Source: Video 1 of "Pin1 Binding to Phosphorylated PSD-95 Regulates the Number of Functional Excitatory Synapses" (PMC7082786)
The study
The authors change the level of the prolyl isomerase Pin1 in cultured hippocampal neurons (from E18 embryos) and study the scaffold protein PSD-95, dendritic spines and excitatory synaptic transmission.

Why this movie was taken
It illustrates the optical method used to look at spontaneous NMDA-receptor-mediated calcium entry. Neurons express the calcium sensor GCaMP6S (brighter when calcium rises) and are imaged live on a spinning disk confocal with a 100X objective, in 0 Mg2+ solution with TTX to block action potentials and an AMPA receptor blocker. Dendrites and their spines are filmed in one panel. Colours are not explained: green is probably the GCaMP6S signal; red may be Turbo-mRFP (the shRNA marker) or a static reference image of the cell. Whether this cell carries an shRNA is not stated. Recordings used 200 ms per frame, but the timing of these 30 frames is not stated; no clock or scale bar.

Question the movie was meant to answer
Does calcium change spontaneously in these neurons under these conditions, and if so where, when and for how long?

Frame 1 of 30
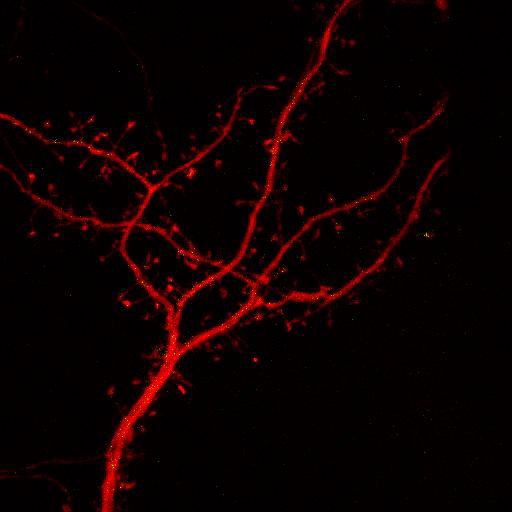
A hippocampal neuron spreads its dendritic arbor here: one thick parent dendrite splits into thinner daughters, all studded with spines, many with a rounded head on a thin neck. Most excitatory synapses sit on such heads, where PSD-95 anchors NMDA receptors opposite a glutamate-releasing terminal; the presynaptic axons are not labelled. The outline probably comes from the cell-filling Turbo-mRFP or a static reference image, so it shows anatomy rather than activity.

With TTX blocking action potentials, terminals should still release single vesicles at random. AMPA receptors are blocked, and removing Mg2+ unplugs the NMDA receptor pore, so glutamate can admit calcium without prior depolarization. The narrow neck tends to confine that calcium to one head, while pumps and buffers clear it. GCaMP6s follows with a slow decay, so brief entry should register as a longer-lasting glow. The experiment asks where and how often this happens.

For now the arbor looks close to rest. The probable GCaMP6s signal is only sparse specks along the shafts, with small clusters at a few spine-like sites, including one beside the outermost distal dendrite. Those clusters could be weak local calcium elevations, but a single frame cannot separate them from resting sensor signal or detector noise. No branch is filled with calcium.

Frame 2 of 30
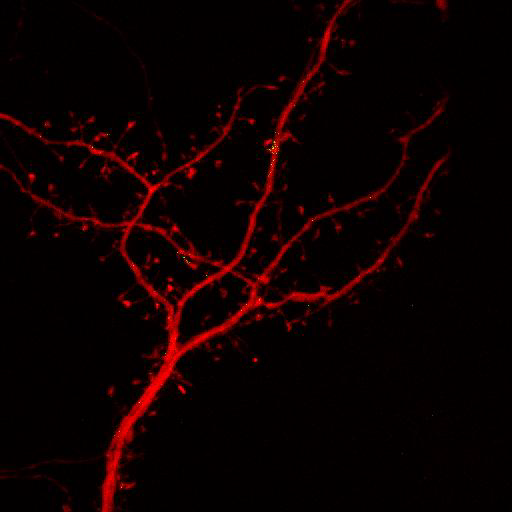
Calcium now appears to be rising at a few separate sites rather than across the arbor, as expected if single synapses are admitting it independently. The probable GCaMP6s signal has gathered where spines meet the long ascending dendrite, with sparser specks a short way along the adjoining shaft. A smaller cluster lies on a spine-like protrusion of the thin dendrite that crosses the arbor, where the nearby shaft already had specks. Meanwhile the cluster beside the outermost distal dendrite has gone, and specks along most other shafts have thinned.

NMDA receptors opened by a spontaneously released vesicle could explain such sites. At the ascending dendrite, the shaft signal might be calcium escaping through a short neck, entry at a shaft synapse, or release from internal stores. These are guesses: the clusters are only a few pixels across, and noise remains possible until one persists. The outline has not moved or changed its noise at all, as a still reference image would behave, so it maps the spines but cannot show whether they keep their shape.

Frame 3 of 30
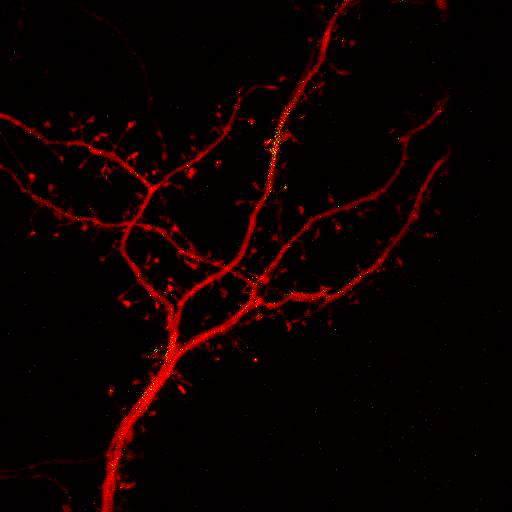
The site on the long ascending dendrite now looks like real calcium elevation: its probable GCaMP6s signal has persisted and spread along the shaft in both directions from the spine bases. Diffusion of calcium or calcium-bound sensor would do this, as would release from internal stores or entry at neighbouring synapses; the frames cannot separate these. The spread weakens the idea that each signal stays within one spine head.

New small clusters mark spine-like protrusions beside the first major fork, a spine near the upper side branch, and a spot just off the ascending shaft, fitting independent synaptic sites. The cluster on the thin crossing dendrite has gone, so it was either brief or noise.

Specks also dot the thick parent dendrite and the lower distal branch, but they have increased over cell-free background too, so this wider rise may be partly detector noise and is not yet evidence of an arbor-wide calcium increase.

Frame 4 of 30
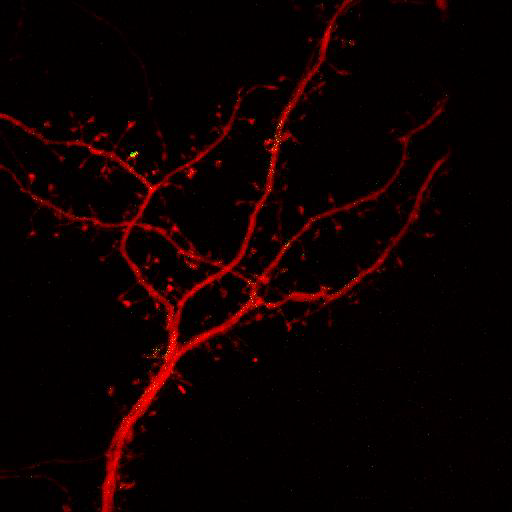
A single spine on the upper left branch, just beyond its distal fork, now takes up calcium strongly: its head showed no clear signal one frame ago and is now the brightest GCaMP6s-like spot in the arbor. The shaft beneath and the neighbouring spines stay dark, so the rise is confined to one synaptic compartment. This is the pattern expected when glutamate from one vesicle opens NMDA receptors on that head, with the neck holding calcium back, though the frame cannot identify the channel. Its intensity and compact fit to the head make detector noise unlikely.

The ascending dendrite behaves differently: its shaft signal is weaker but still present, consistent with calcium being cleared while the sensor decays slowly. The faint cluster beside the first major fork also persists, which favours a real local elevation or resting signal there, whereas the spot off the ascending shaft has gone. A few specks on the right-hand branch remain unproven.

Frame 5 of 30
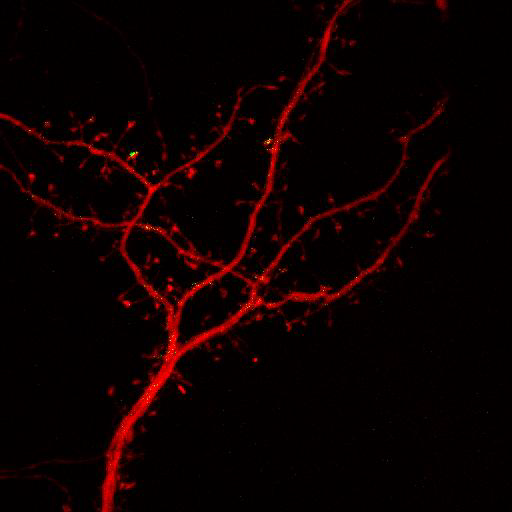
The strongly active spine on the upper left branch still holds its calcium signal, near its previous brightness, while the shaft below stays dark. Its persistence rules out a one-frame noise spike and fits slow GCaMP6s decay after a brief influx, or receptors that are still admitting calcium. Without a known frame interval, these cannot be separated.

On the ascending dendrite, the shaft has largely cleared, yet a spine beside it has brightened. Opposite changes in spine and shaft argue against calcium simply spilling in from the dendrite; fresh entry at that spine is more likely, probably through NMDA receptors after another vesicle release.

Elsewhere, a short stretch of the thin crossing dendrite has gained shaft signal, and weaker specks line the lower ascending dendrite; both need to persist to count. The cluster beside the first major fork has nearly vanished, so my suggestion that it might be steady resting signal now looks unlikely. The right-hand branch specks have gone too, as noise or a very weak transient would.

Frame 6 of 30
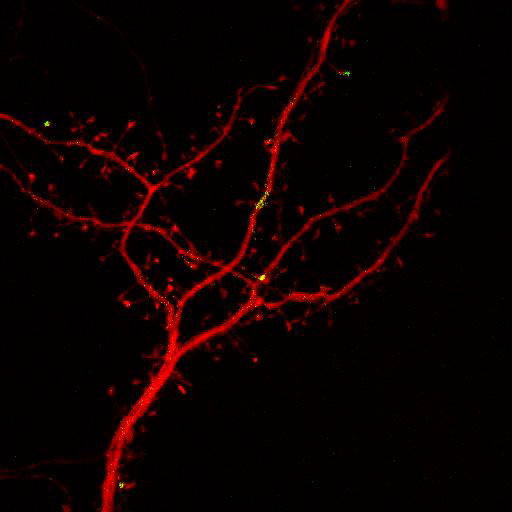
Calcium now rises at several separate sites while the earlier ones clear. The strongest new signal fills the tip of a long spine near the top of the ascending dendrite, fading toward its neck, with the parent shaft next to it dark. Other compact sites appear at a spine-like spot beside the outer upper left branch, beside the thick parent dendrite (weaker), and at the base of the right-hand branch, where faint specks came before. Dark dendrite between them argues against one spreading wave and fits independent vesicle releases opening local NMDA receptors.

A short stretch of the mid-ascending dendrite also brightens. Its visible flanking spines stay dark, so a shaft synapse, a hidden spine or internal store release is likelier than spillover from them.

The strong upper left spine has gone dark, and the earlier ascending-dendrite spine has nearly cleared. Such abrupt loss is fast for GCaMP6s at 200 ms spacing, so these frames are probably further apart, or weak signal is cut off. The crossing dendrite's shaft signal has faded too, leaving specks near its spines.

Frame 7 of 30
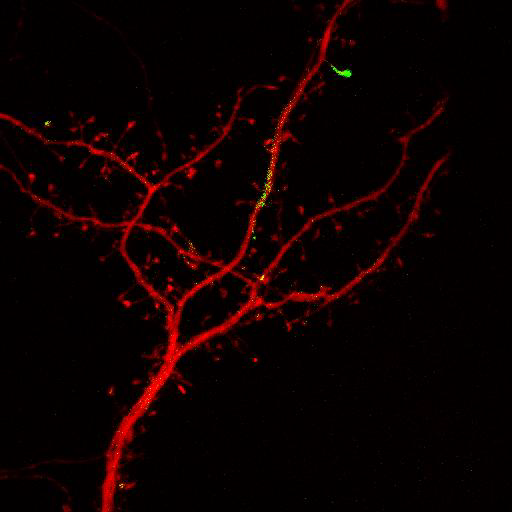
Calcium keeps building in the long spine near the top of the ascending dendrite: the GCaMP6s-like signal now fills the whole head and runs down the neck, thinning toward its base. The gradient points to entry at the head, probably through NMDA receptors there, with calcium or calcium-bound sensor then diffusing down the neck. The parent shaft at the junction stays almost dark, so a long, thin neck and the dendrite's larger volume and clearance probably keep this event local.

The mid-ascending dendrite has a separate, slower-looking rise: its shaft signal lengthens mainly away from the parent dendrite. Simple diffusion should spread both ways, so this bias hints at added entry or store release on that side, though weak signal could hide the rest. A small spot also appears beside the lower shaft.

The outer upper left, right-hand branch base and thick parent dendrite sites dim without vanishing, fitting clearance plus sensor decay. Specks near the crossing dendrite's spines increase slightly but remain unproven.

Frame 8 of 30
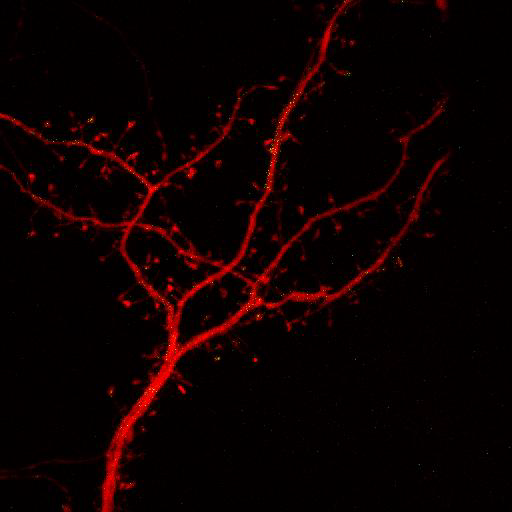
Calcium is now falling almost everywhere, most sharply in the long spine near the top of the ascending dendrite. Its GCaMP6s-like signal has gone from the neck and almost all of the head, leaving a few specks at the tip and more than a tenfold drop in one frame. Influx has therefore probably stopped, with pumps, exchangers and buffers restoring low calcium. The parent shaft beside it shows no matching rise, so this event stayed largely local. GCaMP6-type sensors are reported to lose signal at about 1-5 per second at 20 °C [PMC5138832], too slow for such a drop in 200 ms, so the frames are probably spaced further apart, or the display hides weak signal.

The mid-ascending shaft clears unevenly: its proximal stretch, brightest before, is now dark, while weak signal persists farther out. Passive decay alone should leave the brightest part visible longest, so later distal entry or store release, or faster proximal clearance, is possible.

The right-hand branch base, outer upper left, thick parent and crossing-dendrite sites are also back near baseline. Faint specks at a few other spines remain unproven.

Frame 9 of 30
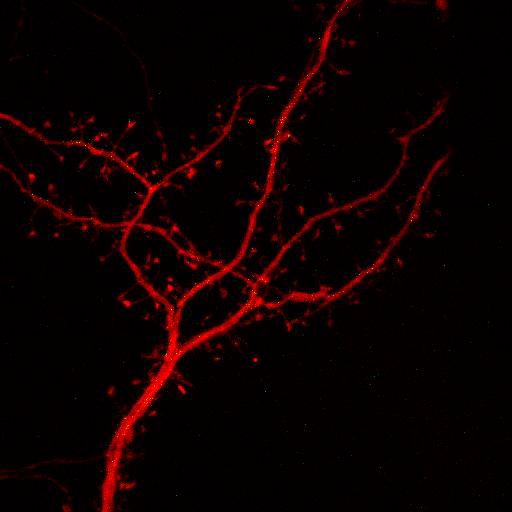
The arbor returns close to rest: almost every site that had raised calcium has now cleared, and no spine head replaces them with a strong signal. The long spine near the top of the ascending dendrite has lost its last GCaMP6s-like specks at the tip, so its event lasted about three frames and ended without filling the shaft. The mid-ascending shaft has also faded to scattered specks, as have the spots beside the thick parent dendrite, at the right-hand branch base and on the outer upper left.

Such a lull fits vesicle release at independent terminals, where random gaps are expected, while pumps and exchangers in the dendrite probably complete recovery. Because signal fades at many unrelated sites over the same two frames, falling calcium is a likelier reason than spines being lost one by one; the outline behaves as a still reference image, so it cannot confirm that directly.

A few specks remain on the ascending shaft near the long spine, on the outermost right branch and along the upper left shaft. They are no stronger than earlier flicker, so I would not count them as new entry.

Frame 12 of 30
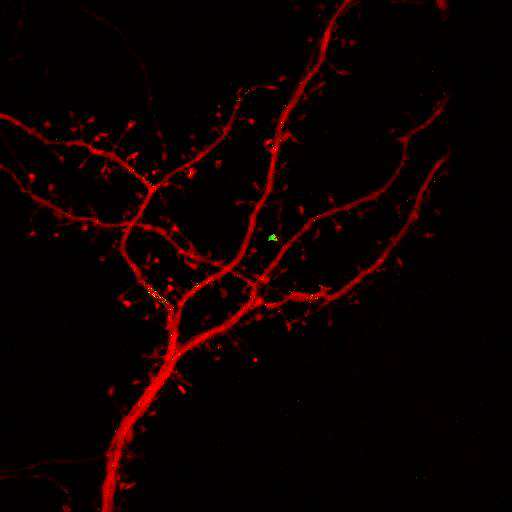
The lull ends with calcium rising at separate places in turn. After a weak flicker at the right-hand branch base, a small patch of shaft lights up where the outer arm of the upper left branch joins its fork; it lasts one frame and then falls to a few specks, so it was brief or near the detection limit.

Next, a very strong, compact GCaMP6s-like signal appears within one frame between the ascending dendrite and its right-hand neighbour. It sits beside a faint spot near a thin, dim process, so it is probably the head of a long spine whose neck is hard to see. Both nearby shafts stay dark, as expected if vesicle release opened NMDA receptors on that head and the neck held the calcium back. The parent dendrite cannot be identified.

Meanwhile, the left daughter dendrite shows weaker, elongated shaft signal just above the fork where it parts from the ascending dendrite. No visible spine there is strongly lit, so a shaft synapse, hidden spine or internal store release is more likely than spillover. A few specks also mark the thin twig at the far end of the upper left branch's inner arm, too weak to count yet.

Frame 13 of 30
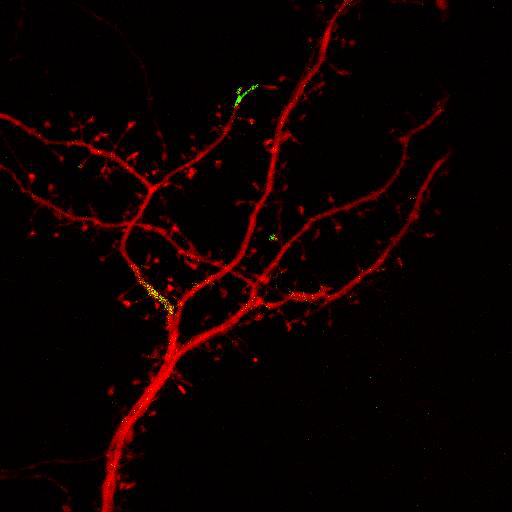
Calcium now rises through short stretches of dendrite as well as single spine heads. Near the far end of the upper left branch's inner arm, where the thin shaft splits into an end twig and a short side protrusion, the GCaMP6s-like signal goes from a few specks to very strong. It is densest at that small split, extends into the twig and stops sharply on the branch side. Entry there, perhaps through NMDA receptors, could raise calcium steeply in so small a volume, while the shaft leading back probably dilutes and clears it. The specks seen on this twig one frame ago were therefore probably its start. The patch that lit earlier at the branch's main fork is a different site, well back along the inner arm, and stays dark.

The left daughter dendrite builds more gradually: its shaft signal strengthens and lengthens, still without a clearly lit spine, suggesting continued entry or store release plus diffusion.

The isolated spine-like site fades to about half while nearby shafts stay dark, consistent with local clearance. These differing time courses argue against one arbor-wide trigger.

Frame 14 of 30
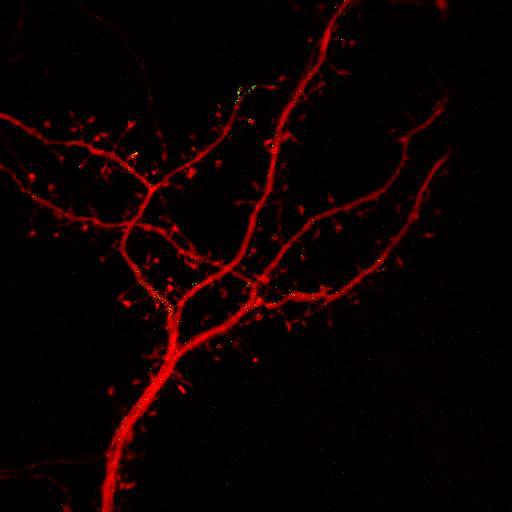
Calcium is being cleared from both dendritic stretches while a spine that was active before begins to take it up again. Near the end of the upper left branch's inner arm, the GCaMP6s-like signal collapses unevenly: the small split, densest before, is nearly dark, while remnants stay in the side protrusion and end twig. The split probably loses calcium into the connected shaft as well as through pumps, whereas the ends have less volume to drain into. Lingering entry at those ends is also possible.

The left daughter dendrite fades to specks along the same stretch without a bright front moving onward, so its rise ends as a local event rather than a travelling wave. The isolated spine-like site is now dark.

On the outer arm, just beyond the main fork, a spine head lights up while its adjoining shaft stays dark. It appears to be the head that fired strongly in frames 4-5, now rising only about a third as far, so one synapse can admit calcium again after recovery and in different amounts. A fresh vesicle release onto the same NMDA receptors would explain this. A smaller spot beside the lower ascending dendrite is still too weak to count.

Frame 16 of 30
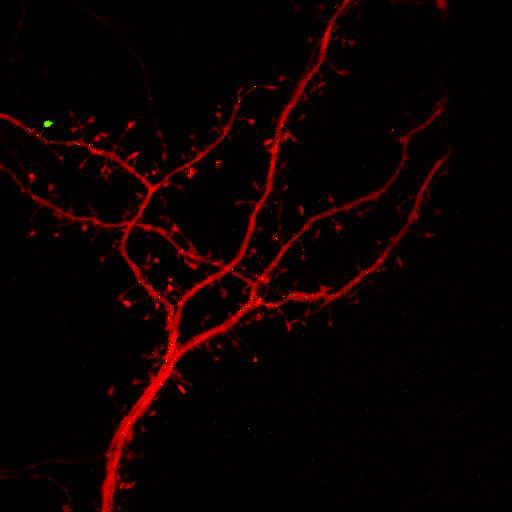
One spine head on the outer upper left branch takes up calcium abruptly while the rest of the arbor recovers. It appears to be the head that lit in frames 6-7, and this second event is more than twice as strong. It was dark one frame earlier and now carries a compact, very strong GCaMP6s-like signal, so its rise falls within a single frame interval. A second vesicle release opening NMDA receptors on that head would explain it, with the neck slowing calcium's escape. Specks appear along the parent shaft below in the same frame; they could be slight leakage, but earlier flicker there was as strong without a lit head.

The spine closer to the fork on the same arm dims slightly and then goes dark just as this head fires. Nothing bright travels between them, which favours independent releases over a spreading signal.

The inner arm's end twig has almost cleared, and the left daughter dendrite keeps only sparse specks, as calcium removal and sensor decay would produce. A faint spot beside the upper right-hand dendrite appears briefly and fades, so it remains unproven.

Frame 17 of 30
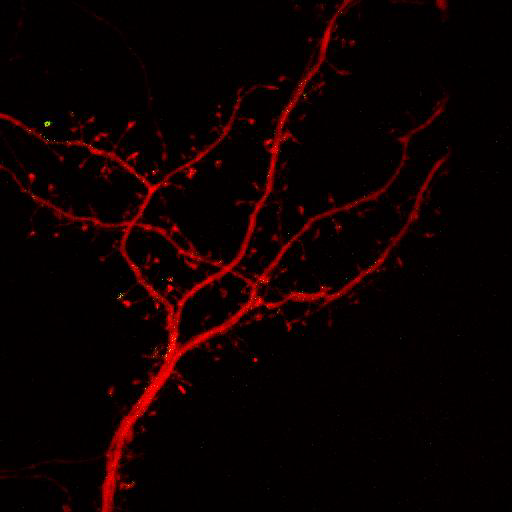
The strongly active spine head on the outer upper left branch is now clearing its calcium, as expected once NMDA receptor entry slows and pumps and buffers take over. Its GCaMP6s-like signal falls to about half but stays the clearest in the arbor, so this event spans at least two frames, with a rise faster than its decay. Specks still line the parent shaft below. They came up in the same frame as the head and have not grown since, so there is no visible head-then-shaft delay to mark them as calcium or calcium-bound sensor leaking through the neck, and they are weak enough to be flicker.

A long-necked spine on the left daughter dendrite begins a new, moderate rise at its head. The head beside it stays dark and their parent shaft shows no matching increase, so entry at that one synapse, after its own vesicle release, is likelier than spillover from the dendrite. Fainter specks on a spine head nearer the fork with the ascending dendrite, and beside the upper ascending dendrite, need to persist before they count.

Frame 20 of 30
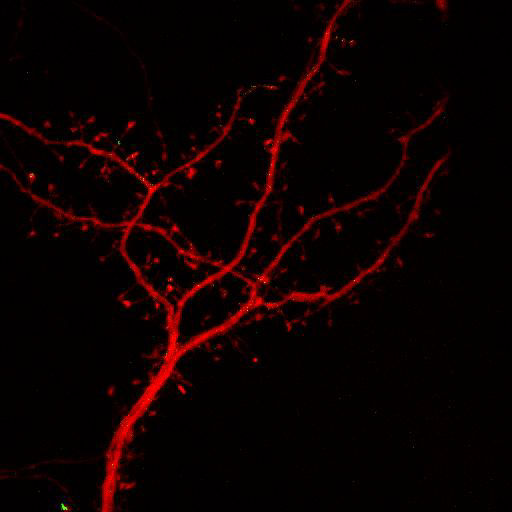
Calcium clears from the spines that were active, while entry begins elsewhere. The outer upper left head falls to a few specks and then goes dark, and the specks along its parent shaft fade with it, so leakage through the neck remains unproven. The long-necked spine on the left daughter dendrite also clears within one frame. Its neighbour nearer the fork with the ascending dendrite brightens, then fades over the next two frames, so its earlier specks now count as the start of a modest local event. Specks gather along the upper ascending shaft for a frame and disperse.

The strongest new GCaMP6s-like signal sits on a faint, thin process beside the base of the parent dendrite and lasts at least two frames. It could be a spine or a short stretch of neurite; whether that process is dendrite or axon is unclear, so NMDA receptor entry is only a guess.

Weak signal returns along the thin end twig of the upper left branch's inner arm, the stretch that lit strongly in frame 13. Three neighbouring heads near the top of the ascending dendrite now glow faintly together; a shared presynaptic axon, local spread or chance could explain that, if it persists.

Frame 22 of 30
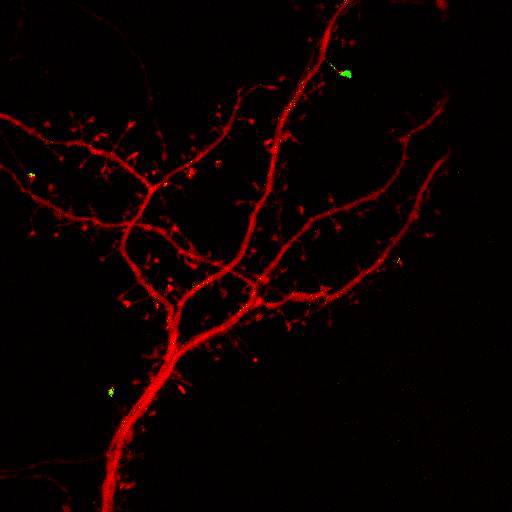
A long spine near the top of the ascending dendrite takes up calcium strongly, and it appears to be the same one that was active earlier. If so, one synapse can reactivate after full recovery, as expected if its terminal releases another vesicle onto intact NMDA receptors. Its GCaMP6s-like signal starts as specks at the tip, then fills the head within one frame and reaches thinly down the neck. This tip-first order supports entry at the head. The shaft at the junction stays dark; specks farther along it were present before the head peaked, so they are not evidence of spillover.

A head on the outer crossing dendrite peaks one frame earlier and is already dimming, while an isolated spine-like head beside the thick parent dendrite lights up abruptly. These staggered, widely separated events fit independent releases.

The process beside the parent's base has cleared. The three faint neighbouring heads have also faded without building, so their shared-axon explanation gains no support.

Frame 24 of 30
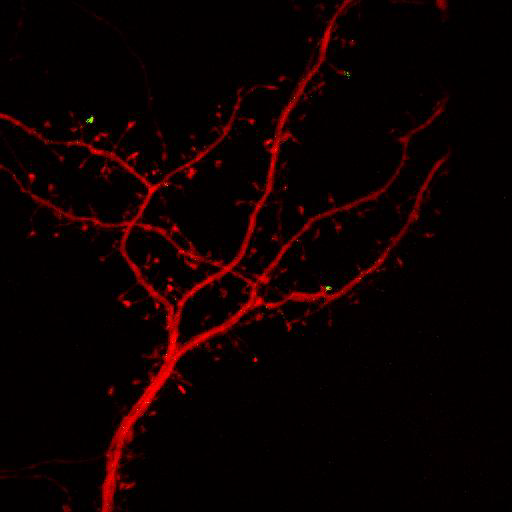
The long spine near the top of the ascending dendrite is recovering in steps, while two other spines begin taking up calcium. Its GCaMP6s-like signal leaves the neck first, shrinks within the head, and now survives only as specks at the tip. The neck probably drains into the shaft and starts with less signal, so it drops below visibility sooner; the tip is also the likely entry site. The parent shaft shows no matching rise, so this event, like the spine's first, stays largely local and lasts only a few frames.

The isolated head beside the thick parent dendrite clears faster, and the outer crossing-dendrite head is already dark.

A head on the outer upper left branch goes from dark to strong within one frame, consistent with a new vesicle release opening its NMDA receptors. A spine on the right-hand branch builds from specks to a compact glow. Weak shaft specks accompanied its onset but have faded as the head brightens, which argues against spillover from the dendrite.

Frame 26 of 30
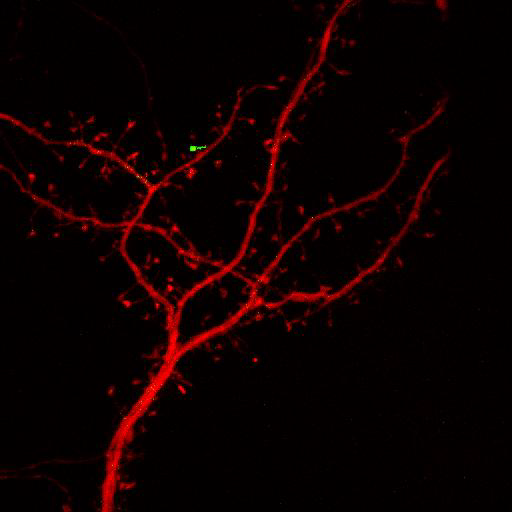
A spine on the inner arm of the upper left branch now takes up calcium strongly, beginning at its head. The head was dark, then half filled with a few specks along the neck, and now the GCaMP6s-like signal fills it and forms a thin line down the neck almost to the dendrite. This order fits NMDA receptor entry at the head after a vesicle release, with calcium or calcium-bound sensor diffusing along the neck. The shaft at the junction remains dark, so whatever leaves the neck is probably diluted and cleared below visibility.

The spines active before are recovering: the outer upper left and right-hand branch heads drop to specks and then go dark, and the long spine near the top of the ascending dendrite clears within one frame.

Faint shaft signal flickers along the left daughter dendrite for one frame. On the outer arm it lasts two, ending up nearest the fork, away from the recently active head, so leakage from that head is an unlikely source.

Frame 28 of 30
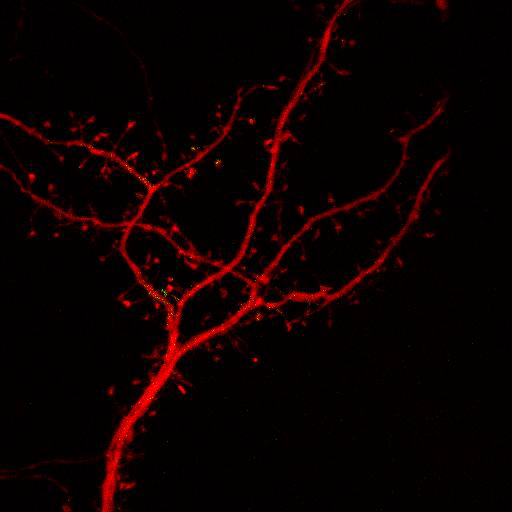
The outer arm of the upper left branch now shows a real calcium rise in its shaft, which I had called flicker. Its GCaMP6s-like signal strengthens over successive frames into a line ending at the fork, where a small patch lit in frame 11, then fades to specks. Neither the inner arm nor the shaft below the fork lights up, so calcium entering the larger junction is probably diluted and cleared below visibility. With no strongly lit spine alongside, a shaft synapse, hidden spine or store release remains possible.

The inner-arm spine recovers neck first: the neck signal breaks up while the head shrinks, leaving specks. A separate head across the shaft then lights moderately while the dendrite between stays dark, favouring its own vesicle release over spread.

The left daughter dendrite becomes active again on the stretch that lit in frame 13, just above its fork with the ascending dendrite, now with a spine-like cluster beside its speckled shaft. NMDA receptor entry there could spill into the shaft, but both appear in the same frame, so their order is unresolved.

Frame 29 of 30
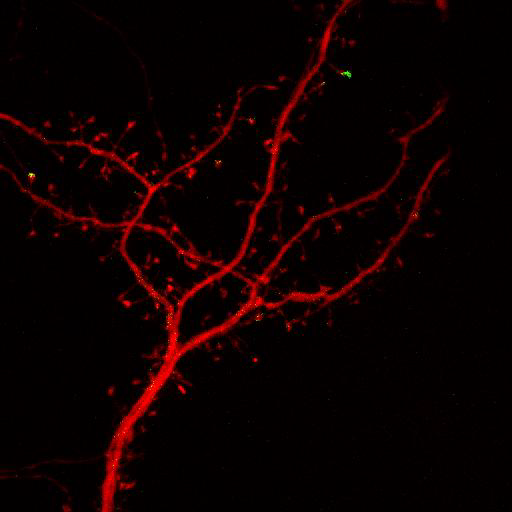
The long spine near the top of the ascending dendrite takes up calcium again: its head was dark one frame ago and now carries the strongest GCaMP6s-like signal in the arbor. If it is the same spine as before, this is its third event, suggesting an intact synapse whose terminal releases repeatedly, though chance cannot be excluded over so few frames. The signal fills the outer head while the neck and parent shaft stay dark, again fitting NMDA receptor entry near the tip before any spread.

The head on the outer crossing dendrite that fired in frames 20-22 also lights up again, more moderately, with no matching shaft signal. These two heads were also active within a frame of each other last time. Given their separation and the dark dendrite between them, independent releases remain likelier than a shared trigger, but two coincidences cannot settle it.

Elsewhere calcium is clearing. The outer arm's shaft is almost dark, the inner-arm spine has recovered, and the spine-like cluster on the left daughter dendrite has gone, leaving sparse shaft specks. The head across the inner arm keeps a weak signal, supporting a real local event.

